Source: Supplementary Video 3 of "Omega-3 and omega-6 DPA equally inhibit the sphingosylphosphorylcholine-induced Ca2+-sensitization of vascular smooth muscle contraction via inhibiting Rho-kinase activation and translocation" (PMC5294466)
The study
The authors test how two forms of the fatty acid docosapentaenoic acid (n-3 DPA and n-6 DPA) bear on the response of vascular smooth muscle to the lipid sphingosylphosphorylcholine (SPC), using pig coronary artery strips and cultured human coronary artery smooth muscle cells.

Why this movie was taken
It is one of three time-lapse films of the cultured human cells given SPC: without DPA, after n-3 DPA, or after n-6 DPA. This file should be the n-6 DPA condition; that rests on the caption number and file order, as no treatment is printed in the frames. Near-confluent cells were kept 48 h without serum or growth factors, pretreated with 60 µM n-6 DPA for 30 min, then given 30 µM SPC. Single greyscale panel; no fluorescent marker is described for these films. One image every 30 s for 30 min (61 frames); the printed clock (h:mm:ss) runs from 0:00:00 to 0:30:00. No scale bar.

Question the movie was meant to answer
What happens, if anything, to the shape, length and arrangement of the cells during 30 min with SPC after n-6 DPA pretreatment, and when?

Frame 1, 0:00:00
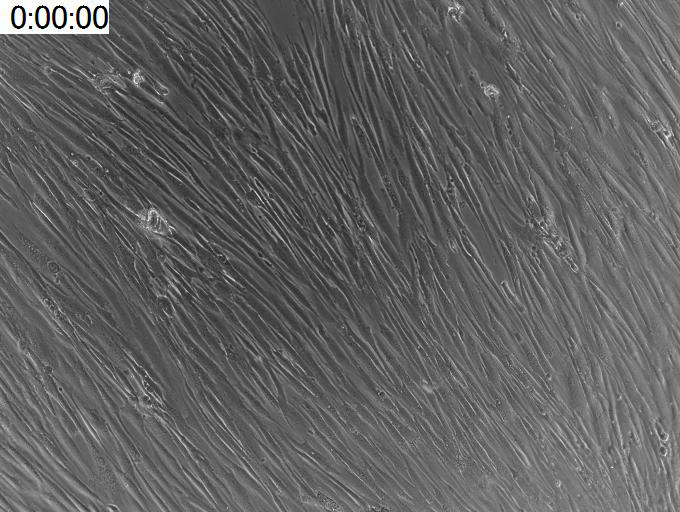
These are human coronary artery smooth muscle cells, the contractile cells that set the width of the arteries feeding the heart. Each carries actin and myosin filaments coupled through adhesions to the dish, so tension can shorten the cell or pull its ends loose. Normally a calcium rise activates myosin light chain kinase, and myosin phosphatase reverses its effect. In other work on vascular smooth muscle, SPC drives a Rho-kinase pathway, through the Src-family kinase Fyn, that inhibits the phosphatase; myosin stays phosphorylated and force builds with little calcium rise, a route linked to vasospasm. The n-3 fatty acid EPA blocks the activation and translocation of Rho-kinase (PMC12187668). How it does so is unsettled: cholesterol-rich membrane rafts have been proposed as the site of SPC action, yet coronary smooth muscle cells stripped of cholesterol still contracted to SPC (PMC9857160). The test here is whether n-6 DPA, which differs from n-3 DPA in double-bond position, also protects.

At clock zero the cells look relaxed and well anchored: long, thin spindles lie side by side in a nearly continuous sheet, sharing a gently fanning alignment typical of crowded smooth muscle. Their ends are extended and only narrow, smooth cell-poor areas separate some bundles. A few bright, rounded clumps are probably dying cells or debris, perhaps from serum starvation. Contrast comes from cell thickness and edges, so myosin activity must be inferred from shape.

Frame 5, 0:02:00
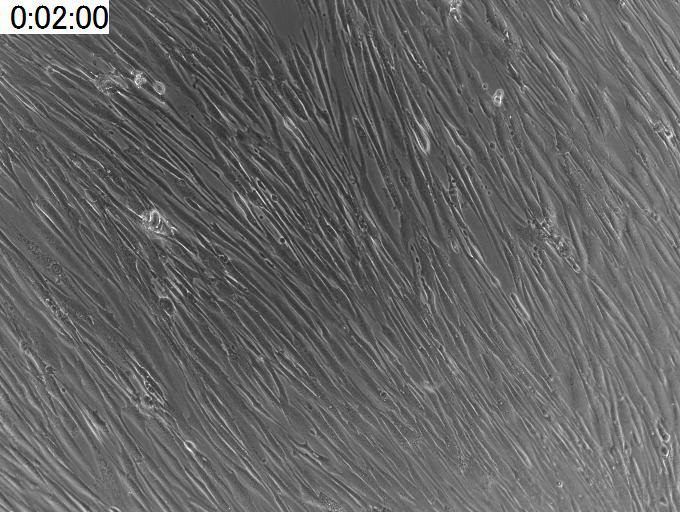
A few cells have begun to contract within the first two minutes, while most of the sheet still holds its length and alignment. In the upper middle of the sheet, one spindle starts to thicken by 0:00:30, and by 0:02:00 its lower end has drawn into a blunt, bright-rimmed bulge. Another cell, several spindles to its left, develops a similar swelling between 0:01:30 and 0:02:00. Toward the lower right, a third cell separates from its neighbours as a short, bright-rimmed rod by about 0:01:30, with both ends drawn in, and a few scattered cells elsewhere become thicker and brighter. The bulging fits an end losing its grip under actomyosin tension, which pulls cytoplasm into a shorter, taller body that refracts more light.

These shape changes build over successive frames in single cells beside neighbours that keep their shape, so the slight drift of the whole field cannot explain them. The scattered starts probably reflect differences in adhesion or in Rho-kinase activation between cells. SPC may therefore be getting past n-6 DPA, but so few cells could also be responding to handling. No broad gaps have opened yet. One of the rounded clumps slides and changes shape, supporting its reading as loosely attached material.

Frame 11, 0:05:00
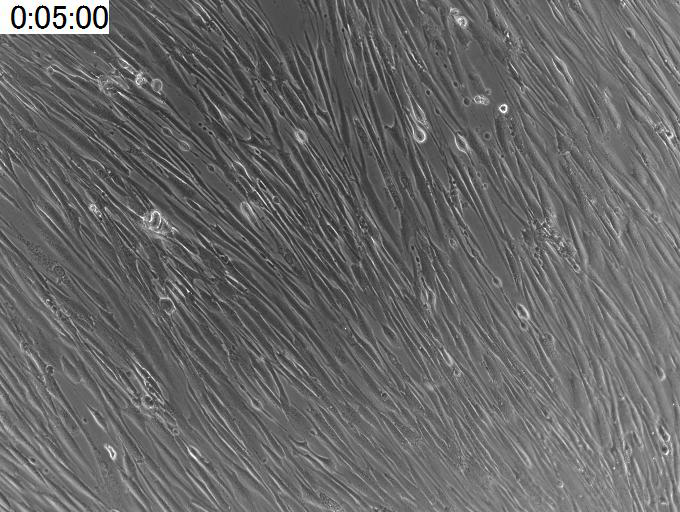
More cells are contracting, the first responders are going further, and the sheet has started to part, so SPC appears to be driving force in some cells despite n-6 DPA. The left-hand responder pulls into a compact, bright-rimmed body by about 0:03:30, as does a spindle to the right of the first responder a little later. The lower-right rod shortens steadily to an oval by 0:05:00, while the first responder's bulb draws back gradually. At lower left, a long, thick cell holds its length until 0:04:30, then is compact by 0:05:00. That delay followed by a jump suggests tension building until an adhesion fails, probably with elastic recoil.

From about 0:04:00 the already sparse patch at upper right begins to clear: cells around the rounded debris there draw in their edges, and bare dish grows quickly between them over the last minute. Low crowding probably leaves those cells with fewer neighbours to resist their pull. Continuing recruitment makes a brief handling jolt less likely, though only comparison with the other films can tie it to SPC. Most of the sheet remains long and aligned. Intact cells could still be under tension, since firmly anchored ends would hide it.

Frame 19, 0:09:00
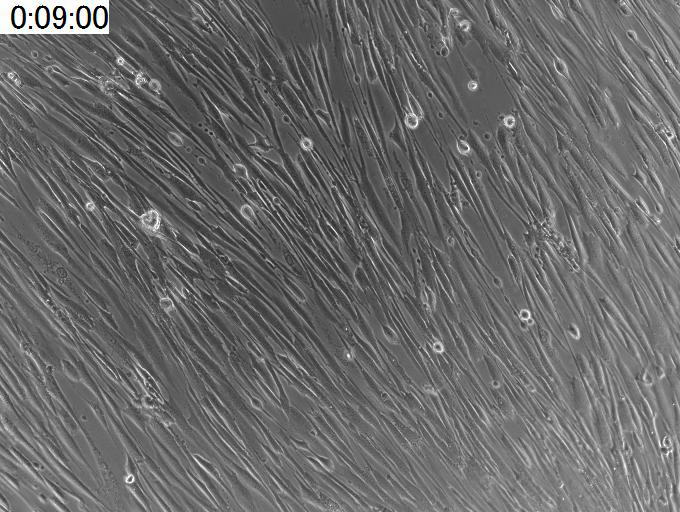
Contraction is spreading cell by cell and opening the sheet, so SPC still appears to drive force past n-6 DPA in a growing minority. The largest change is at upper right, where the bare area more than doubles between 0:05:00 and 0:09:00 as cells retract to its margins and small rounded bodies are left inside it. Smaller clear spaces open between spindles left of the first responder and at lower left, probably as the cells there narrow or retract.

The cells that shortened early are now rounding up. The first responder's bulb becomes nearly spherical by about 0:07:00 and creeps up toward its tapered, apparently still-anchored upper end. The left-hand responder becomes rounder, the lower-right rod is a ball by about 0:07:30, and the spindle to the right becomes blunter by 0:09:00: cortical actomyosin probably keeps squeezing a freed body while adhesion weakens. A cell below centre, thickening since before 0:05:00, is nearly round by 0:07:00 and trails a small bead of cytoplasm, which it takes up by 0:09:00. A two-lobed cell left of centre likewise fuses into one oval between 0:08:30 and 0:09:00. Another cell at lower right is drawn into a short, bright-rimmed form by about 0:08:30.

Still, most cells remain long and aligned. This staggered recruitment suggests varied thresholds or adhesion strength, though some rounding could reflect lipid toxicity or detachment.

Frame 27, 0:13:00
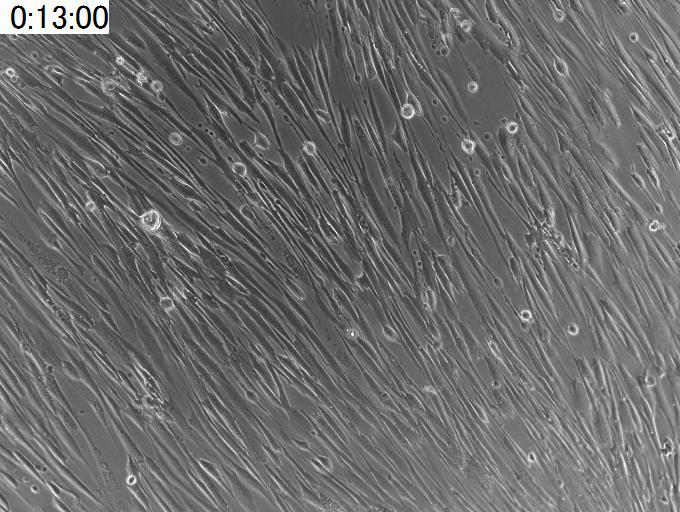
Contraction is still being recruited one cell at a time, and partly shortened cells go on to round up, so n-6 DPA has delayed or prevented collapse in most of the sheet at best. The lower-right teardrop turns into a ball by about 0:11:00, and two cells left of centre also become more compact. The first responder keeps creeping toward its upper end, while the left-hand responder shifts the opposite way. Each is probably being reeled in toward whichever end still holds. In the centre, a spindle's lower end becomes blunt and brighter around 0:11:00, and more compact cells appear near the right edge by 0:13:00.

Two contracted cells change in another way. The cell below centre that had rounded into a bright ball loses its shining rim between 0:10:00 and 0:11:00 and stays in place as a dim outline. A swollen tip left of centre does the same around 0:10:00, turning dark and granular inside an almost unchanged outline. Neighbouring balls stay bright, so focus is not the cause, and the remaining outlines argue against either cell simply floating away. Their membranes may have failed, letting the contents leak out and the refraction fall, but flattening is an alternative. The remaining spindles keep their shared alignment, with small spaces between them, but force in these anchored cells cannot be judged from shape.

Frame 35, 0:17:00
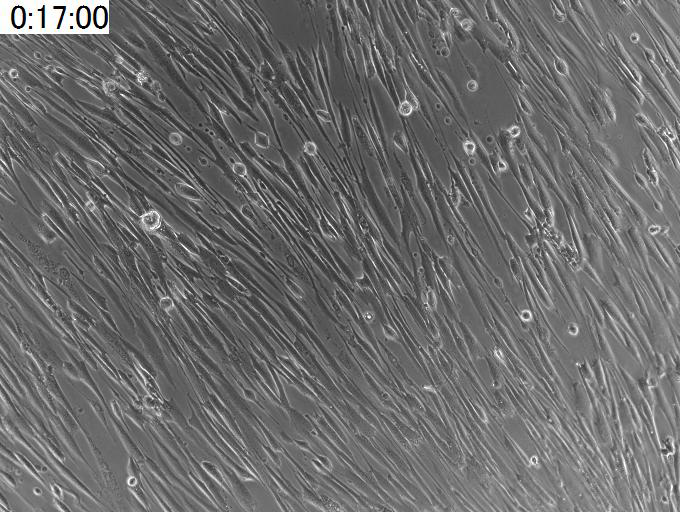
SPC-driven contraction, if that is what this is, still reaches new cells at 13 to 17 minutes, so n-6 DPA has not closed the pathway in every cell. The clearest case is a cell just below the cell-poor area at upper right: its end is a curved, swollen tip at 0:13:30 and a compact, bright body by 0:14:30, then barely changes. Nearby, another cell beside the debris cluster shows a rounded tip by 0:14:30 that persists, and a spindle below it shrinks into a small, bright body by 0:17:00. Toward the lower right, several neighbouring cells pull back blunt upper ends, widening a clear space. Such grouping suggests that one end's release may unload or tug its neighbours, though shared local adhesion would look similar.

The early responders, meanwhile, stay rounded with only slight creep, probably because little attached length remains to shorten. None visibly re-extends. Most spindles still lie long and aligned, so the response remains patchy rather than a collapse of the sheet.

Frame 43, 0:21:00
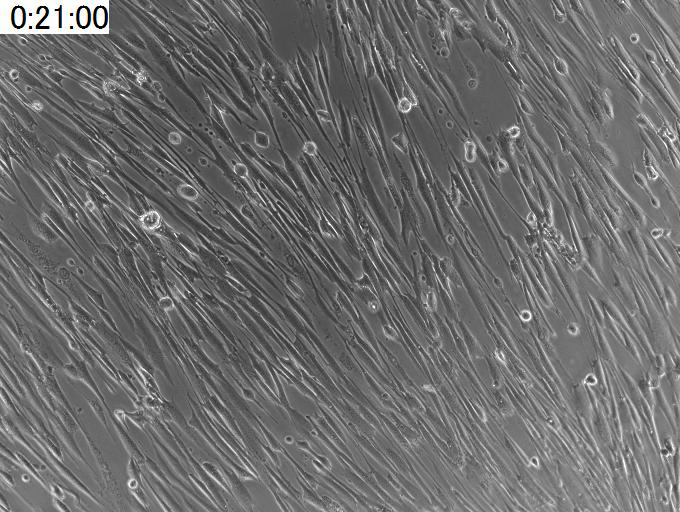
Cells are still giving way one at a time, so n-6 DPA has not stopped the response by 21 minutes, though most of the sheet still holds. An elongated cell left of centre draws into a bright-rimmed oval by about 0:18:30. At lower left, the upper end of a long cell snaps into a bright, angular tip between 0:18:00 and 0:18:30. Near the left edge of the sheet, a spindle that has been thickening becomes compact abruptly between 0:20:30 and 0:21:00. Among the lower-right neighbours that had drawn back blunt ends, one gathers into a compact, bright body between about 0:19:00 and 0:20:30. This second step supports partial release followed by rounding, probably as cortical tension outlasts the remaining adhesions.

The early responder just right of the first one becomes two-lobed by 0:18:00. A small, separate round body lies close below it at 0:17:00 and meets it at about 0:17:30, so the second lobe is probably that body joining on, perhaps a bead of the cell's own cytoplasm left on a retracting thread and now reeled in, rather than a new bleb pushed out. A ball within the cell-poor area dims abruptly between 0:17:30 and 0:18:00 yet keeps its outline and place while neighbours stay bright, which fits loss of contents better than lifting out of focus. The earliest responders stay rounded, with no visible relaxation.

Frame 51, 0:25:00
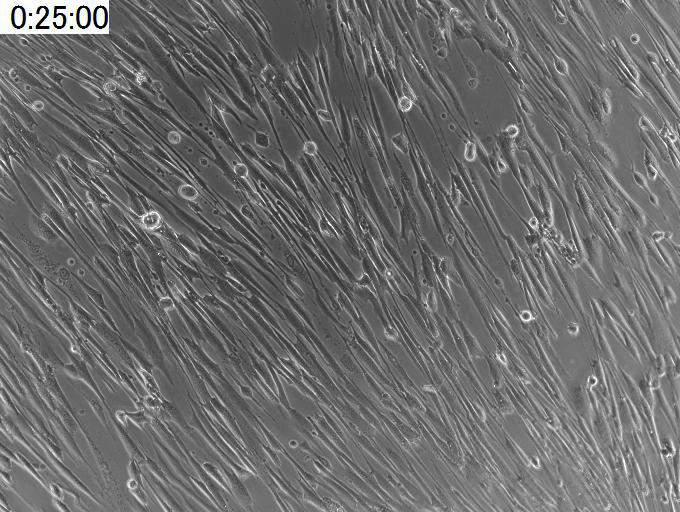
Contraction seems to have nearly stopped recruiting new cells, and most of the sheet remains long and aligned four minutes on. What changes now is mostly further rounding of cells that had already shortened. The cell near the left edge completes its rounding into a ball by about 0:22:00. Just below centre, one compact, tapered cell gradually becomes a rounder, bright-rimmed body, and a cell at the edge of the debris cluster also gathers into a smoother ball. Cortical tension is probably still squeezing them as their remaining attachments weaken. At lower left, a small bright body stands out more by 0:25:00 and may be one late responder.

The slowdown suggests that the most responsive or weakly anchored cells have already let go, leaving cells that n-6 DPA protects or whose adhesions hold against hidden force; shape alone cannot separate these. The early responders still show no re-extension.

A small bright body near the centre slides across the spindles, against their alignment. It is therefore probably a loose cell or fragment drifting over the sheet, rather than a cell reeling itself in. A diamond-shaped cell left of centre loses its bright rim, mostly between 0:23:00 and 0:25:00, and its interior turns darker and granular while its outline stays the same. Structures beside it stay sharp, and the cell does not spread, so leakage of contents is more likely than a focus shift or respreading, though not shown.

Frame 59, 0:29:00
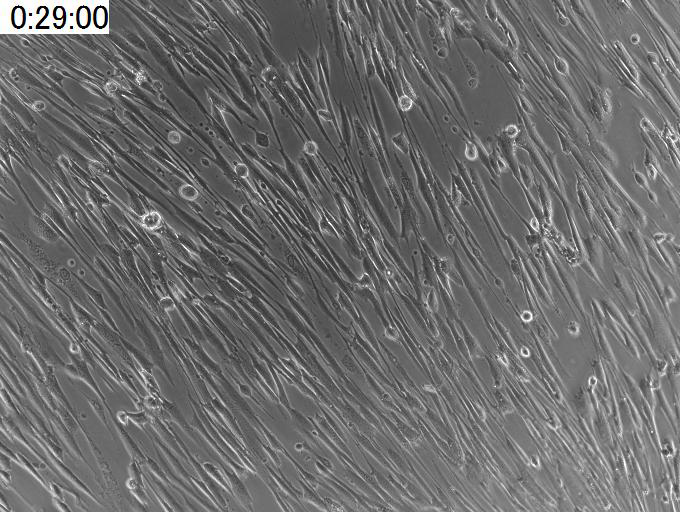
Even at 25 to 29 minutes a cell can still give way, so my suggestion that recruitment had nearly stopped was premature. Toward the lower right, just left of the bright ball, what looks like the upper end of a spindle draws into a thick, bright body by 0:25:30. It is a compact oval by 0:26:30, then moves ever more slowly along the cell axis, becoming rounder and smaller by 0:29:00. This fast-then-slow course fits an adhesion failing under stored actomyosin tension, with elastic recoil followed by slower cortical squeezing. A loose cell landing there is possible, but the slowing motion along the spindles' alignment makes it less likely.

The two-lobed cell below the upper-right cell-poor area becomes a teardrop, perhaps as its lobes merge. At lower left, the angular tip gathers into a rounder bulb.

Most spindles remain long and aligned, and shortened cells do not visibly re-extend. Under n-6 DPA, therefore, contraction stays patchy but unfinished; how much is protection needs the SPC-only film.

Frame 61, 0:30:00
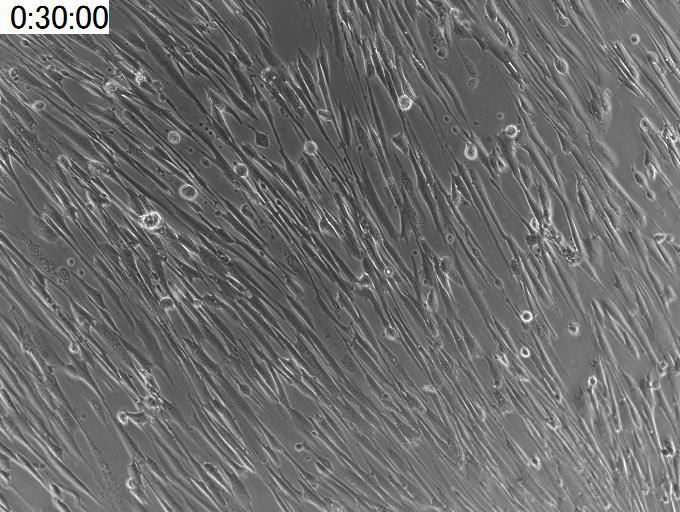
The cells have settled into a near-steady state for the last minute, and no whole cell shortens. The late responder at lower right has almost stopped creeping and keeps its small oval shape, as expected once recoil is spent and remaining attachments or drag balance cortical tension. The teardrop cell below the upper-right cell-poor area and the early responders also stay rounded, so there is still no sign of relaxation or respreading. Left of centre, one small tip among the spindles brightens and may be starting to retract, so recruitment cannot be said to have ended.

Over the 30 minutes, scattered cells shortened and rounded from the first two minutes onward, and clear spaces opened between spindles, while most cells kept their length and shared alignment. In the matching SPC-only film, several times as many cells round up and broad bare areas open, so the sheet here is largely spared. The n-3 DPA film is spared to a similar degree by 30 minutes. With one field per condition, this is consistent with n-6 DPA giving strong but incomplete protection, the responders probably being cells in which Rho-kinase-dependent tension still builds. The film cannot separate blocked signalling from strong anchorage hiding force in the long cells, nor exclude some lipid toxicity.

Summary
Smooth muscle cells pull on the dish through actomyosin, and adhesions resist. In other work, SPC acts through Fyn and Rho-kinase to keep myosin phosphorylated, so an anchored spindle can build tension until an end lets go. At 0:00:00 long, aligned spindles form a nearly continuous sheet. A few cells thicken within two minutes; by 0:05:00 scattered cells are compact and a clear area is opening at upper right, which more than doubles by 0:09:00. Freed cells then round up, while others give way at different times.

By 0:17:00 many still-elongated spindles look narrower, with sharper edges and clear spaces between them, especially toward the right. The sheet has therefore loosened widely, probably through partial retraction, as well as losing single cells to rounding. From 0:17:00 to 0:30:00 change continues but slows: clear spaces go on widening, shortened cells round further, and late responders appear, such as the one at lower right around 0:25:30. I saw no shortened cell re-extend.

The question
Cells do change shape after SPC despite n-6 DPA. A scattered minority shorten and round up from about two minutes, and many others appear to narrow or partly retract. By an automatic count, bright rounded bodies rise from 3 at the start to about 20 by 0:09:00 and then level off (19 at 0:30:00). Featureless, cell-free area rises from about 0.6% to 2.7% of the field by 0:17:00 and 3.8% by 0:30:00. Most cells remain elongated and aligned, so the sheet does not collapse.

The other films put this in scale. With SPC alone the same count goes from 2 to about 80 by 0:17:00 and 110 by 0:30:00, and bare area reaches about 14%. After n-3 DPA rounded bodies stay near 6 until 0:17:00, then reach about 22, with bare area going from about 1.7% to 5.4%. The n-6 DPA cells are thus largely spared compared with SPC alone and end close to the n-3 cells, but their responders appear earlier. This is one field per condition, counts depend on a brightness threshold, starting density differs, and treatments are inferred from file order; the early difference from n-3 DPA may be chance. Shape does not measure force.

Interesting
First, retraction looks clustered: clear spaces grow around the upper-right area and among neighbours at lower right. One release may load or free the next cell, or local adhesion may be weak. I am moderately sure of the clustering and unsure of the cause. Spatial statistics, traction-force microscopy and laser-cutting single cells would test this.

Second, the late lower-right responder shortens fast, then creeps ever more slowly, suggesting adhesion failure, recoil and cortical squeezing. I am fairly sure of the course, less so of the mechanism. Faster imaging with labelled paxillin and actin, with or without a Rho-kinase inhibitor, would test it.

Third, several contracted cells or rounded bodies lose their bright rim while keeping their outline: the ball below centre and a swollen tip left of centre around 0:10:00 to 0:11:00, a ball in the upper-right clear area at 0:18:00, and, more gradually, a diamond-shaped cell left of centre by 0:25:00. Neighbours stay bright, so focus is not the cause. Their membranes may have failed, perhaps because SPC, a lysolipid, is toxic at this dose or because contraction damages them; flattening is an alternative. I am fairly sure of the change and unsure of the cause. Propidium iodide during imaging, plus SPC washout to see whether rounded cells respread, would separate injury from contraction.

